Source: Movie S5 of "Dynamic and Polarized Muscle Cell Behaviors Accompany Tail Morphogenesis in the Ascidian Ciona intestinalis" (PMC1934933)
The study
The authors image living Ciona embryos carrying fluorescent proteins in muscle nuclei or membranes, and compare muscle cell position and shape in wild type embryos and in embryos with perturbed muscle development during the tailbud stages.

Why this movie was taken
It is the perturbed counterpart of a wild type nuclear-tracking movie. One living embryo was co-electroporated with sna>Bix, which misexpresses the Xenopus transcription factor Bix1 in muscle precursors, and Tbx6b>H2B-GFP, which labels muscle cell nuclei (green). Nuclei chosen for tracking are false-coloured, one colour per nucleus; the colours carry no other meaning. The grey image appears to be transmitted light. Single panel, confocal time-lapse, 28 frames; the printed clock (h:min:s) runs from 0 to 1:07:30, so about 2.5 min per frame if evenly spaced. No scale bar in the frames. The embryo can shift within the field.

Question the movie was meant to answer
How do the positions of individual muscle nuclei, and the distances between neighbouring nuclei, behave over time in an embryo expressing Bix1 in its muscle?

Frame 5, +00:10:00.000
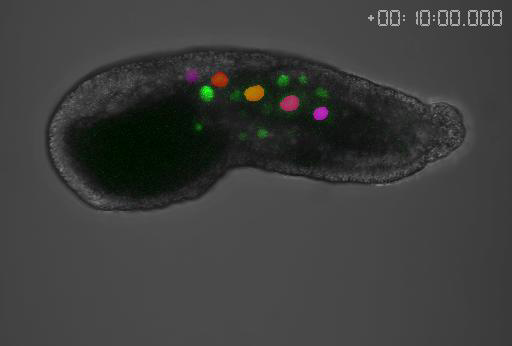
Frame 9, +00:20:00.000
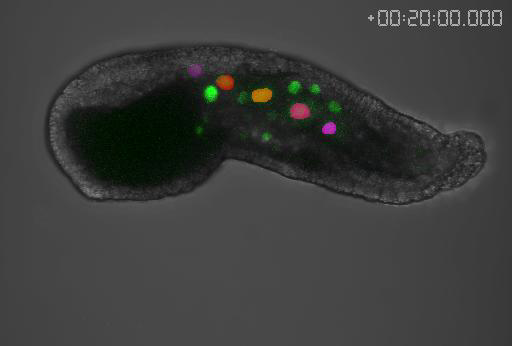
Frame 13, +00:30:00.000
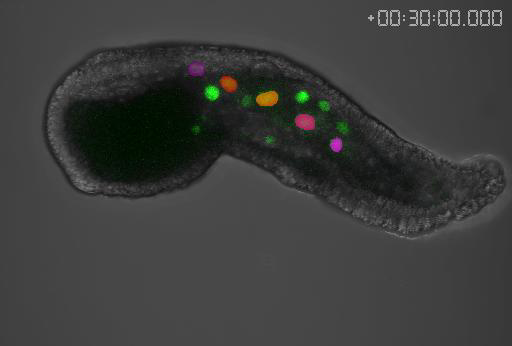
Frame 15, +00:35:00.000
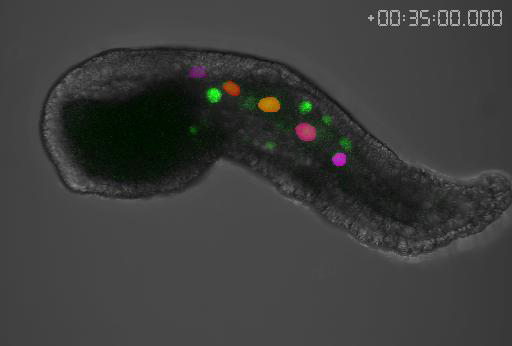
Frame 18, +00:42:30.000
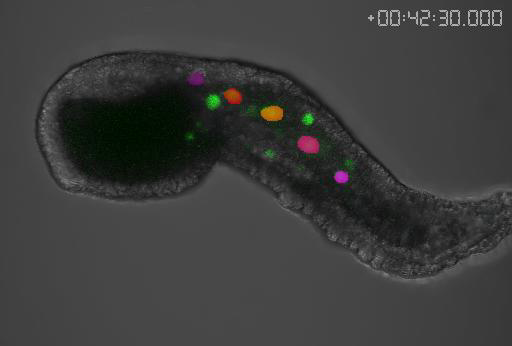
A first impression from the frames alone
The tail bends at a fixed hinge near the first file nucleus; the muscle just trunkward of it does not rotate. Seen: the line joining the junction nucleus nearest the file to the first file nucleus keeps its tilt, about 20 degrees from start to end. The next two segments rotate ventrally by roughly 35 degrees, mostly before 42:30. The file changes from slightly concave dorsally to convex dorsally, with its corner at the first file nucleus. The notes report only an average file tilt, which hides this. Inference: a stiff trunkward block and a compliant zone meet there, or a local ventral contraction or dorsal-ventral growth difference acts at one level. The hinge lies tailward of the ventral notch, so it is not simply the trunk-tail border.

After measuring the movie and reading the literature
Sea squirt tail bends mainly at one spot
In one sea squirt embryo with disturbed muscle, the base of the tail bends downward mostly just behind one muscle nucleus, but the muscle ahead of it only looks still because the picture's fixed axes hide a slow turning of the body.

Tests that cannot be run come first: there are no 3D positions, stiffness, myosin or notochord data, so the mechanism is untested. The one other Bix movie that could be measured did not repeat the fixed hinge.

The ascidian tail normally curls ventrally through the tailbud stages and later relaxes. The finding says that in this Bix1 embryo the curl happens at one fixed hinge and that muscle just trunkward of it does not rotate.

The measurement is accurate for this 1 embryo. The line from the junction nucleus (red) to the first file nucleus (orange) stays near 21 degrees, while the next two segments swing ventrally by 24-28 degrees from frame 5, or 32-34 from frame 1, nearly all before 42:30. The dorsal outline between orange and pink gains about 29 degrees, so the bend is in the tissue and not only in the nuclei. It covers one to two cells: mid-movie, the outline between red and orange also bends by 13-20 degrees.

The interpretation fails on its frame of reference. The trunk turns too, by 11-22 degrees depending on the landmark. Relative to it, the supposedly still segment turns dorsally by 11-22 degrees, and its nuclei move apart by half. Against my reading, the paper's tip-notch line makes the segment steady until frame 19, with a 6 degree turn afterwards. But the notch itself shifts: orange starts 5 px tailward of it and ends 57 px away, which also weakens the claim that the hinge is clear of the trunk-tail border.

In wild type Movie S3 one segment is just as constant, 20.7 degrees with SD 1.5, in a tail that plainly curls. A constant tilt therefore proves no stiff block. What differs is distribution: changes of turn at three joints are +14, +16, +3 in wild type and -16, +32, +2 here, one embryo each. In Bix Movie S7 the muscle is arched from the start, and its bend is spread over several joints and shifts. The Bix embryo in Fig S7C is nearly straight; Fig S2 siblings and Fig S4 larvae bend to differing degrees.

The paper plots these tracks (Fig 3D,E), corrected for embryo rotation, and says Bix1 was already known to shorten and/or bend tails, but gives no segment angles. It also says wild-type-like curved tracks were absent in Bix, which counts against simply calling this normal curling. Later papers credit ventral notochord actomyosin for tail bending. My view: ordinary curling, unevenly placed in one embryo with disordered muscle; the only new detail is where.

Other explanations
1. Stiff trunkward block plus compliant zone (the reader's reading), about 10%. Tests it needs (stiffness, laser cuts, 3D tracks) cannot be run here. For: localised bend; steady in the tip-notch frame to frame 19. Against: dorsal rotation of 11-22 deg relative to trunk tissue, red-orange length 32.6 to 50.1 px, turn at red changes by -15.6 deg, no repeat in S7.
2. Roll or out-of-plane movement alone, about 6%; not excluded without 3D. For: some nuclei fade in and out. Against: both outlines bend, ventral tangent at pink 0.5 to 47 deg.
3. Nuclei shifting dorsoventrally mimic a corner, about 5% as sole cause. For: Bix muscle is disordered. Against: orange and pink stay at 0.35-0.43 of tail depth in the printed frames and the outline bends too.
4. Local active ventral contraction, about 7%, untested. For: published ventral notochord actomyosin in tail bending. Against: nothing localises it to this level.
5. Tracking or display artefact, about 2%: two signals agree.

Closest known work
Nearest opened: PMC1934933 (source): same embryo and tracks, bending by sna>Bix stated from earlier work. Left as new: only that in this one embryo the added bend falls mainly at one nucleus.
PMC8718802 (opened): ventral tail bending at tailbud stages, relaxation later starting in the anterior tail; cites Lu et al. 2020 (notochord actomyosin) and Kogure et al. (Admp). Same process, unperturbed, another ascidian compared with Ciona; no muscle segment angles.
PMC10054466 (opened): states ventral notochord actomyosin provides the force for tail bending, citing Lu et al. 2020; no Bix1, no hinge.
PMC8688927 (not opened, abstract only): muscle cell nuclei in the larval tail; different question.
Lu et al. 2020 and the earlier sna>Bix paper (ref 22) did not come up in the searches and were not read; ref 22 may already show such kinks.

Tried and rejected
Constant image tilt as proof of a non-rotating block: rejected, trunk rotation and the wild type counterexample. 'Tailward of the notch, so not the trunk-tail border': rejected as argued, orange is 5 px tailward of the notch at frame 1 and 57 px at frame 28. Fixed hinge in Bix S7: dorsal muscle edge turns at four joints are 11, 16, 35, 9 deg at frame 3, 2, 53, 17, -14 at frame 17, and 45, 27, 17, 0 at frame 33; the arch exists from the start, and as the labelled patch lengthens the joints are not the same cells. Peak curvature of the outline: too noisy in both embryos; wild type late outline also noisy, including bends of 50-67 deg at single joints, so the wild type comparison rests on nuclei.

